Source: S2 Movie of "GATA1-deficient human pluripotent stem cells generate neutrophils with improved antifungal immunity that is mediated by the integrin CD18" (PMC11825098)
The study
The authors make neutrophils from human induced pluripotent stem cells (iNeutrophils, line IISH2i-BM9), with or without deletion of the transcription factor GATA1, and compare them with primary human neutrophils from healthy donors in tests of neutrophil function, including responses to the fungus Aspergillus fumigatus.

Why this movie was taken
It is part of the cell migration tests; no fungus is mentioned in this assay. Cells in a coated microfluidic device are exposed to the chemoattractant LTB4, with the gradient described as at the bottom of the image. Three labelled panels: wild-type iNeutrophils (left), GATA1-knockout iNeutrophils (centre), primary neutrophils (right). Cells are stained with calcein (live-cell dye, shown white/grey). Yellow lines are software-drawn tracks of the quantified cells; small reddish marks on the first frame are not explained. Fluorescence, 10x objective, one image every 30 s. The printed clock runs from 00:00 to 52:00 min, although the caption says 45 min and the methods 60 min. Scale bar stated as 100 µm.

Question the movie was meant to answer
Do the three kinds of cell move in the LTB4 gradient, and if so in what direction and how fast?

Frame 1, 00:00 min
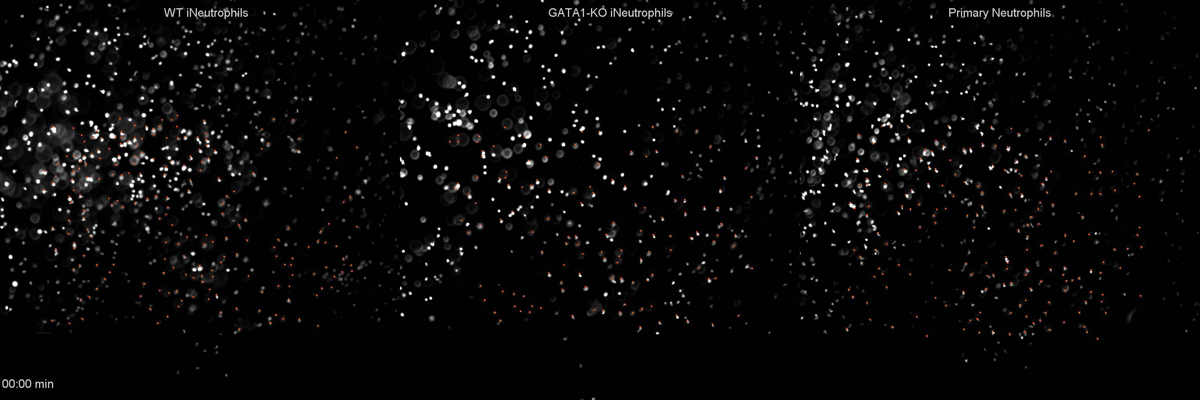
Neutrophils hunt by chemotaxis. LTB4, a lipid that activated leukocytes release to recruit more neutrophils, binds the G protein-coupled receptor BLT1. In neutrophils generally, Gi signalling then builds a Rac- and actin-rich front, while RhoA and myosin contract the rear, so a cell that senses more ligand on one side can crawl that way at roughly 10 µm/min. The test is whether stem-cell-derived neutrophils have this whole chain, from receptor to motor. GATA1 drives erythroid, megakaryocytic and eosinophil/basophil fates, so its loss should favour neutrophil identity; whether the knockout cells also migrate like donor cells is the open question.

All three populations contain many living cells, since calcein becomes fluorescent through esterase activity and stays only behind intact membranes. They lie scattered, with dense groups far from the LTB4 side, and nearly all stop at a sharp limit near it, probably a device wall. The exceptions are telling: about ten primary cells, nearly as many wild-type iNeutrophils and only one or two knockout cells already lie beyond the limit, all in a band under its middle, which suggests an opening there. Some may have entered before the clock started. Many primary cells are already elongated or irregular, suggesting that some have polarised, though a still cannot show movement. The large, faint rings are probably cells out of focus, not yet settled on the coated surface where they could crawl. Direction and speed remain unknown; this uneven distribution is not evidence of attraction.

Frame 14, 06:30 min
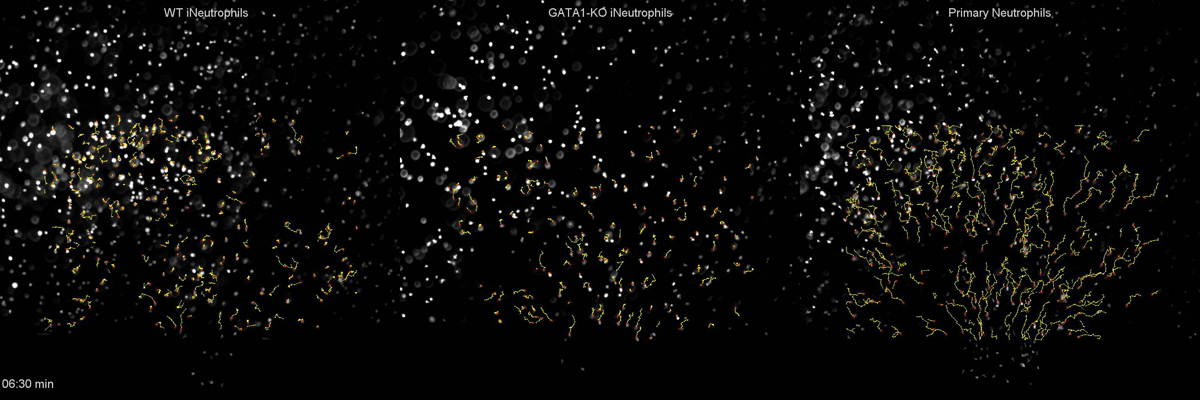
Primary neutrophils are already chemotaxing: within the first minute they set off toward the LTB4 side, and they keep going without an obvious lag, closing on its middle at about 7 µm/min on average. Even cells more than 450 µm back do so, so donor cells read the gradient over a long range. Their tracks are long and persistent, and they converge from both flanks on the middle of that side, beyond which cells accumulate. The limit therefore has an opening there, probably the way LTB4 comes in, and the reddish marks are current cell positions. Almost all bright donor cells have moved, with only a small minority staying put. Bulk flow is nevertheless a poor explanation, because paths zigzag, as expected when cells repeatedly re-aim a Rac-driven front, and because about seven in ten bright cells stay in place in each of the two iNeutrophil panels.

GATA1-knockout cells advance at only about 1.6 µm/min, but those nearest the source make short, roughly aligned runs toward it, suggesting that they sense the gradient. Most wild-type iNeutrophils stay put or wander over short, twisting paths, with almost no net approach; some of those nearest the source already gain ground about as fast as their knockout counterparts. Weaker BLT1 signalling or incomplete maturation could explain this; the tracks cannot say which.

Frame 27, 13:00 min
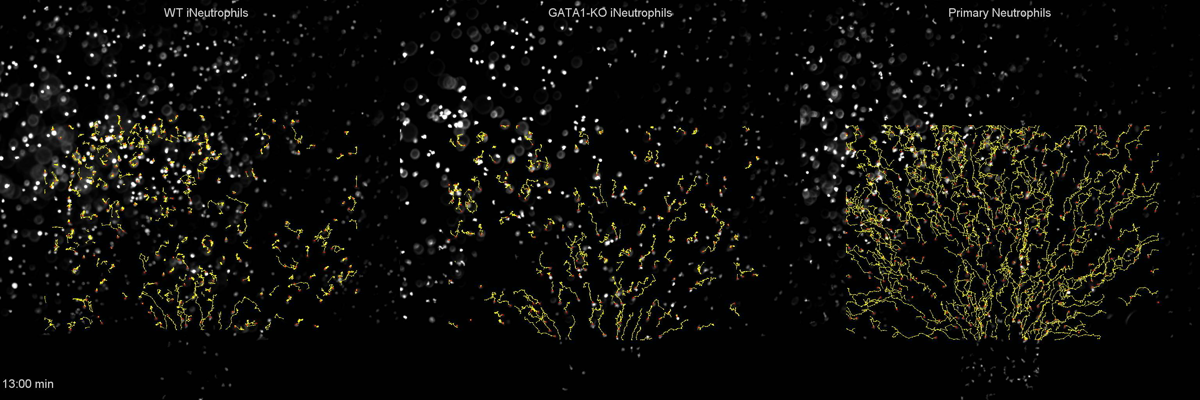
Steering is now clear in all three populations, but over very different ranges. Wild-type iNeutrophils nearest the LTB4 side have extended their paths into a small fan converging on the opening, approaching at about 4 µm/min within 250 µm of it; farther away they gain only about 1 µm/min and their paths remain short knots. GATA1-knockout cells form a broader fan with longer, straighter runs, and their approach also falls with distance, from about 5 to 2 µm/min, though cells farther back have begun heading in too.

Primary neutrophils steer best in this interval, closing at about 8 µm/min with little loss with distance. They fill most of the tracked region with long paths, and more have collected beyond the opening.

Since distance matters so much for the iNeutrophils, many probably have a working motor but need a steeper or stronger LTB4 signal, perhaps because they carry less BLT1. Primary cells could also extend the signal by releasing their own LTB4, a relay known in neutrophils (PMC8262914) but not shown here. Continued spread of the gradient could explain the later recruitment, as could slow crawling that only now reveals its direction.

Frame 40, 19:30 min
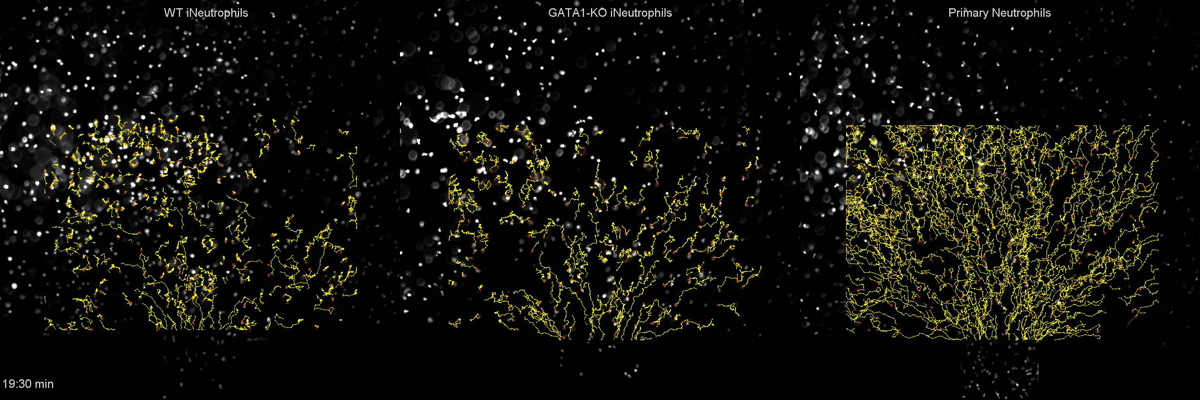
GATA1-knockout cells change most in this interval: their steering now reaches well back from the source. Cells more than 450 µm away now close on it almost as fast as those at middle distance, at about 3.5 µm/min, and few tracked knockout cells still idle. Cells on both flanks and in the middle have joined short runs into long, inward-slanting paths, as if they repeatedly renew a front on the same side. Even above the tracked region, the share of bright knockout cells that stay in place drops from about three quarters to under half. Gradient spread or slow priming of the cells could both produce this backward spread.

Wild-type iNeutrophils also gain at middle distance, where approach rises to about 3 µm/min, and their fan thickens. In their dense far group, however, cells still make knots and gain almost nothing. Knockout cells in the corresponding dense group look knotted too, yet still advance at roughly 3 µm/min, so crowding alone does not explain the wild-type failure. Poor adhesion or uneven maturity could.

Primary neutrophils keep arriving and accumulating beyond the opening, far more than either iNeutrophil type. They crawl as fast as before, but their approach begins to slip, to about 6.5 µm/min. A few bright primary cells stay in place.

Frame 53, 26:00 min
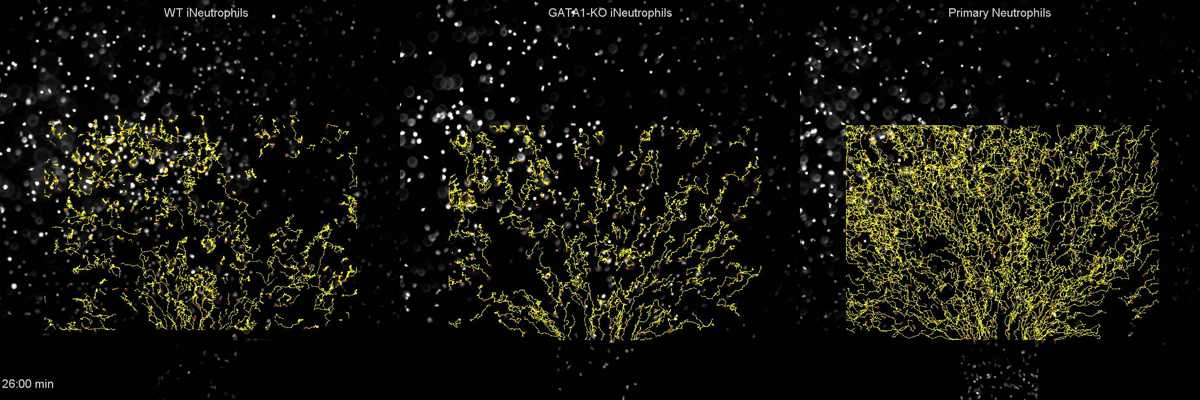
Primary neutrophils lose some of their aim while crawling as fast as ever. Their approach has fallen to about 5 µm/min from a peak near 8, and more of them now make stretches away from the opening. This happens near the source as well as far from it, so a shallow distant gradient is not a sufficient cause, and overlapping old tracks do not create it. The gradient may be settling: in another device, recruitment toward fMLP stalled as the gradient stabilised in time (PMC5507070). BLT1 desensitisation, LTB4 released or broken down by the cells themselves, and early departure of the best responders are other possibilities. Donor cells nevertheless still reach the opening, and the crowd beyond it, about 60 cells, is the largest so far. A few bright, round primary cells have not moved at all, so even donor cells vary.

GATA1-knockout cells hold their approach at nearly 4 µm/min at all distances, lengthening inward-slanting paths that include some from far back, and several more appear beyond the opening. Wild-type iNeutrophils near the opening now approach about as fast as knockout cells there, but most distant cells still make knots. Wild-type cells can therefore follow LTB4 where it is presumably strong, while fewer of them turn crawling into sustained progress farther out. Whether receptor level, polarity or adhesion limits them remains unresolved.

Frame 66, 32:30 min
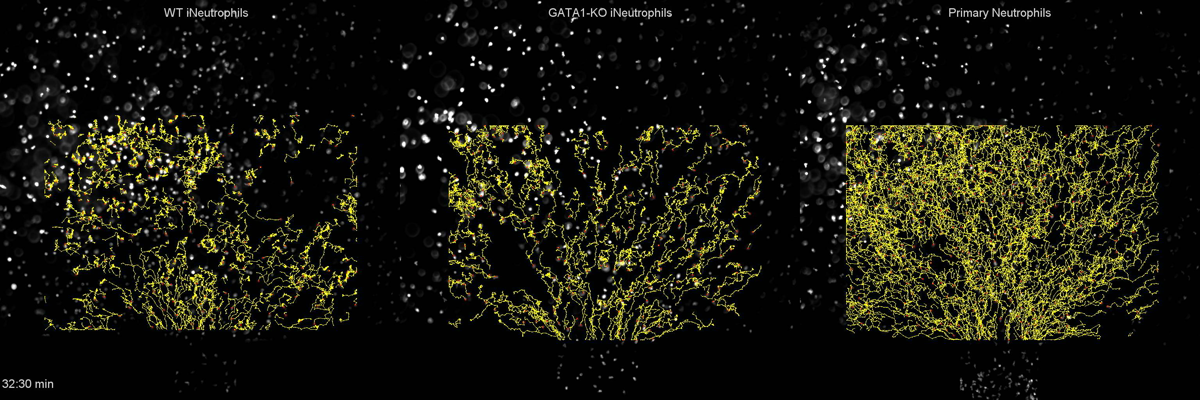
GATA1-knockout cells now reach the passage in numbers: the group beyond their opening grows from about 17 to 26, its largest gain so far, as cells that turned inward earlier arrive. They still close on the source at about 3.6 µm/min, consistent with polarity that keeps being renewed on the LTB4-facing side.

Primary neutrophils keep crawling at an unchanged speed, but with weaker aim, at about 4.5 µm/min of approach. They still cross the opening, yet the crowd beyond it has stopped growing and lies deeper, so the opening is a passage toward stronger LTB4 and not the endpoint. At the upper left, bright primary cells keep exchanging places, while only a few stay fixed.

Wild-type iNeutrophils become more mobile: their typical displacement over three minutes is now about twice that at the start, and they fill in around their fan, including on the right flank and at middle distances. Their overall approach stays near 2 µm/min, because much of the added crawling is not aimed. The dense far group still makes knots. Wild-type recruitment is therefore slow but not finished, and steering seems to limit it more than the motor does.

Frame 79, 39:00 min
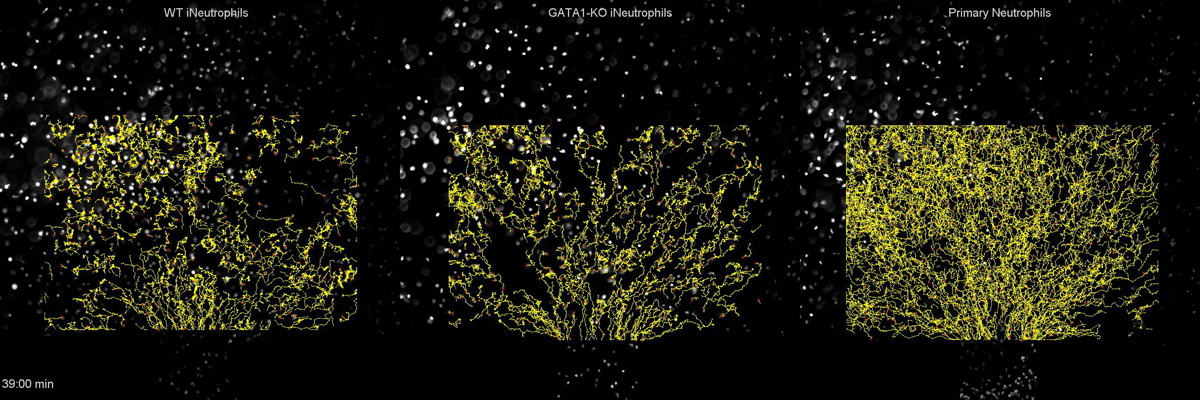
GATA1-knockout cells begin to lose aim: their approach drops from about 3.6 to 2.6 µm/min although they crawl nearly as fast as before. They still lengthen inward-slanting paths on both flanks, but the group beyond their opening no longer grows. The weakening resembles the earlier one in primary cells, which favours a shared cause such as a settling LTB4 gradient, though receptor desensitisation or departure of the best responders would also fit.

Primary neutrophils still approach at about 5 µm/min, with no further loss in this interval. The visible crowd beyond their opening has thinned slightly and is densest at its far side, which fits cells moving on toward stronger LTB4 and out of view. That makes a count there a poor measure of total recruitment.

Wild-type iNeutrophils also fill in around their fan, but the dense far group mostly thickens its knots. On the right flank, a far wild-type cell makes a fairly straight, mostly sideways run, away from the midline. The population shows the same mismatch: wild-type cells now cover almost as much ground in three minutes as knockout cells, yet gain less toward the source. They can hold a front and contract the rear, so for many the limit is probably gradient reading rather than the motor.

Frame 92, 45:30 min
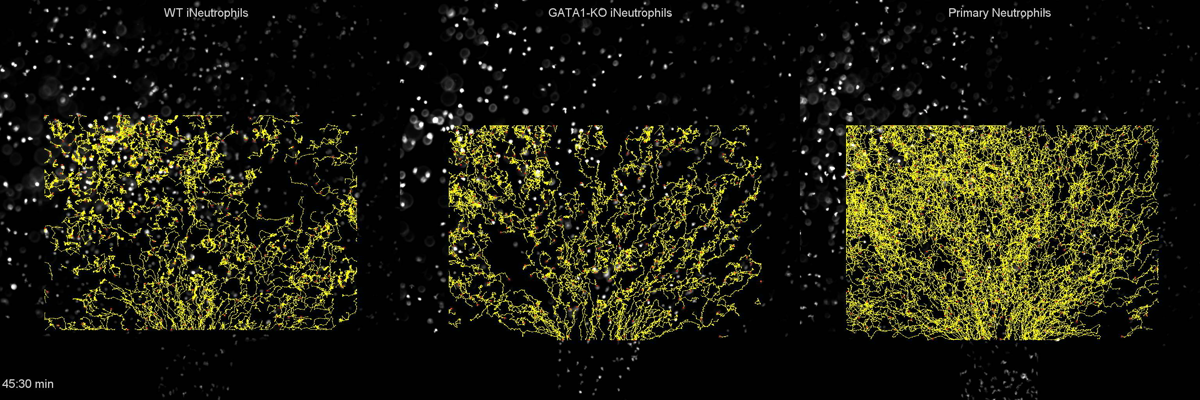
Chemotaxis persists in all three populations, but with weak aim and no new behaviour. GATA1-knockout cells approach at only about 2 µm/min, although they still advance into the empty patch on their left flank and narrow it, and the cells beyond their opening are a little more numerous. Wild-type iNeutrophils gain slightly less overall, but those close to the opening still approach at about 4 µm/min, at least as fast as knockout cells there. On the right flank some wild-type paths enter ground that was empty, while the dense far group still turns in place. About 30 wild-type cells, fainter than the others, now lie in the passage beyond the opening, roughly as many as knockout cells. Wild-type cells that get close can therefore follow LTB4 onward; it is the distant majority that fails.

Primary neutrophils still move through the fan without a clear rise in the crowd past it, as expected if arrivals and departures roughly balance. Their crawling has not slowed, but their approach is about 4 µm/min, half its peak, so direction rather than motility has been lost. A few bright, round donor cells stay fixed. They retain calcein, so death is an unlikely reason; they probably failed to polarise or adhere.

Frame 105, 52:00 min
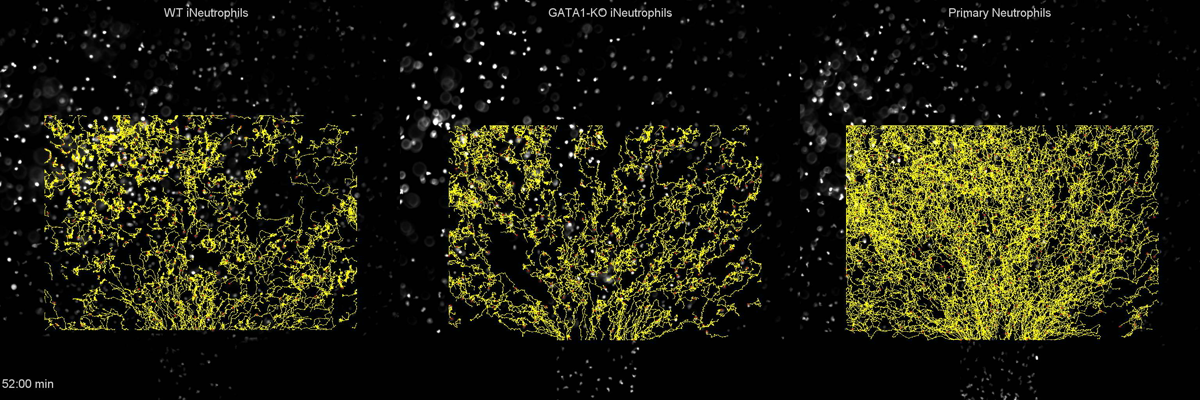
All three populations are still crawling at 52 min and none has reversed as a whole, but the response has weakened. Primary neutrophils move as fast as at the start, yet approach the opening at only about 4 µm/min, half their peak, and roughly one in five of their three-minute stretches leads away. They keep adding paths to the thinly covered right flank near the source, while the crowd beyond the opening does not grow. A handful of bright, round donor cells have stayed fixed throughout, a small minority that has probably not polarised or adhered. GATA1-knockout cells add only short lengths to their paths, at about 2 µm/min, and have lost most of their earlier advantage close to the opening. Wild-type iNeutrophils there still advance at 4 to 5 µm/min, but the dense far group makes no net progress.

Both iNeutrophil types therefore have a working receptor-to-motor chain toward LTB4. Over the whole movie, knockout cells turn crawling into directed progress over a wider area than wild-type cells, but more slowly than donor cells. Removing GATA1 probably favours more mature neutrophil function, though receptor level, polarity and adhesion remain unseparated. The late loss of aim at steady speed in knockout and donor cells points to a changing signal or receptor state more than to exhausted motors.

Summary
Neutrophils in a chemoattractant gradient have to sense LTB4 (known from other work to act through BLT1), keep an actin-rich front on the side facing more of it, and retract the rear. Primary neutrophils did this almost at once. From the first minute they converged from as far as 450 µm and more on an opening, closing on it at about 7 to 8 µm/min until 13:00 min, and by 26:00 a crowd of about 60 cells had formed in the passage beyond, which then stopped growing. Their approach fell to about 4 µm/min by the end at an unchanged crawling speed, so they lost aim, not motility. GATA1-knockout iNeutrophils began with short runs near the source, steered from well back by 19:30, held nearly 4 µm/min until 32:30, then weakened to about 2. Wild-type iNeutrophils made a narrow fan near the opening; those close to it approached at 4 to 5 µm/min, but distant cells mostly stayed put or turned in place and, when they later crawled more, were poorly aimed. No population reversed as a whole. The receptor and the cytoskeleton were not imaged; that part is inference.

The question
All three kinds of cell migrate toward LTB4, converging on the opening (13:00 and 26:00 min). Mean approach, including idle and badly aimed cells, peaked at about 8 µm/min in primary cells (6:30–13:00), nearly 4 in GATA1-knockout cells (13:00–32:30) and 2 in wild-type iNeutrophils. Crawling speed, sampled each minute, was about 11 to 13 µm/min in primary cells throughout and rose from about 4 to 7 or 8 in both iNeutrophil types. Knockout cells therefore exceed wild-type cells mainly in steering and in how early they start. Distances assume that the opening is as wide as in the companion movie with a scale bar, about 260 µm, so values are approximate. Cells that leave the tracked region drop out, which may remove the best responders. There is no LTB4-free control, cell numbers differ, and one movie shows no donor or batch variation.

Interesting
1. Wild-type iNeutrophils near the opening steer about as well as knockout cells there, and late in the movie better, while distant ones fail. They may need a steeper or stronger signal, perhaps through low BLT1. The pattern is clear; the cause is not. Crowding is an incomplete explanation, since knockout cells in a dense group still advance. Test: vary LTB4 dose and seeding density, and measure surface BLT1.

2. Primary and knockout cells lose aim while still crawling, from about 15 and 33 min. A gradient that stops changing, receptor desensitisation, LTB4 made or broken down by the cells, or loss of the best responders could explain it. In an fMLP device, recruitment stalled as the gradient stabilised (PMC5507070). Test: image a tracer dye and renew the LTB4 late in the run.

3. Far above the tracked region, fewer than one bright primary cell in ten stays put over 6.5 min, against about seven in ten of both iNeutrophil types at the start; that share falls to about 40% in knockout cells after 13 min and to 50–60% in wild-type cells only after 32 min. Adhesion may contribute: in the companion movie, knockout cells that also lack the integrin CD18 cover less ground and few enter the passage. Gradient spread, or relay by the cells' own LTB4 in donor cells (PMC8262914), could set the timing; relay is speculative here. Test: block LTB4 synthesis while imaging a tracer, and stain for active integrins.

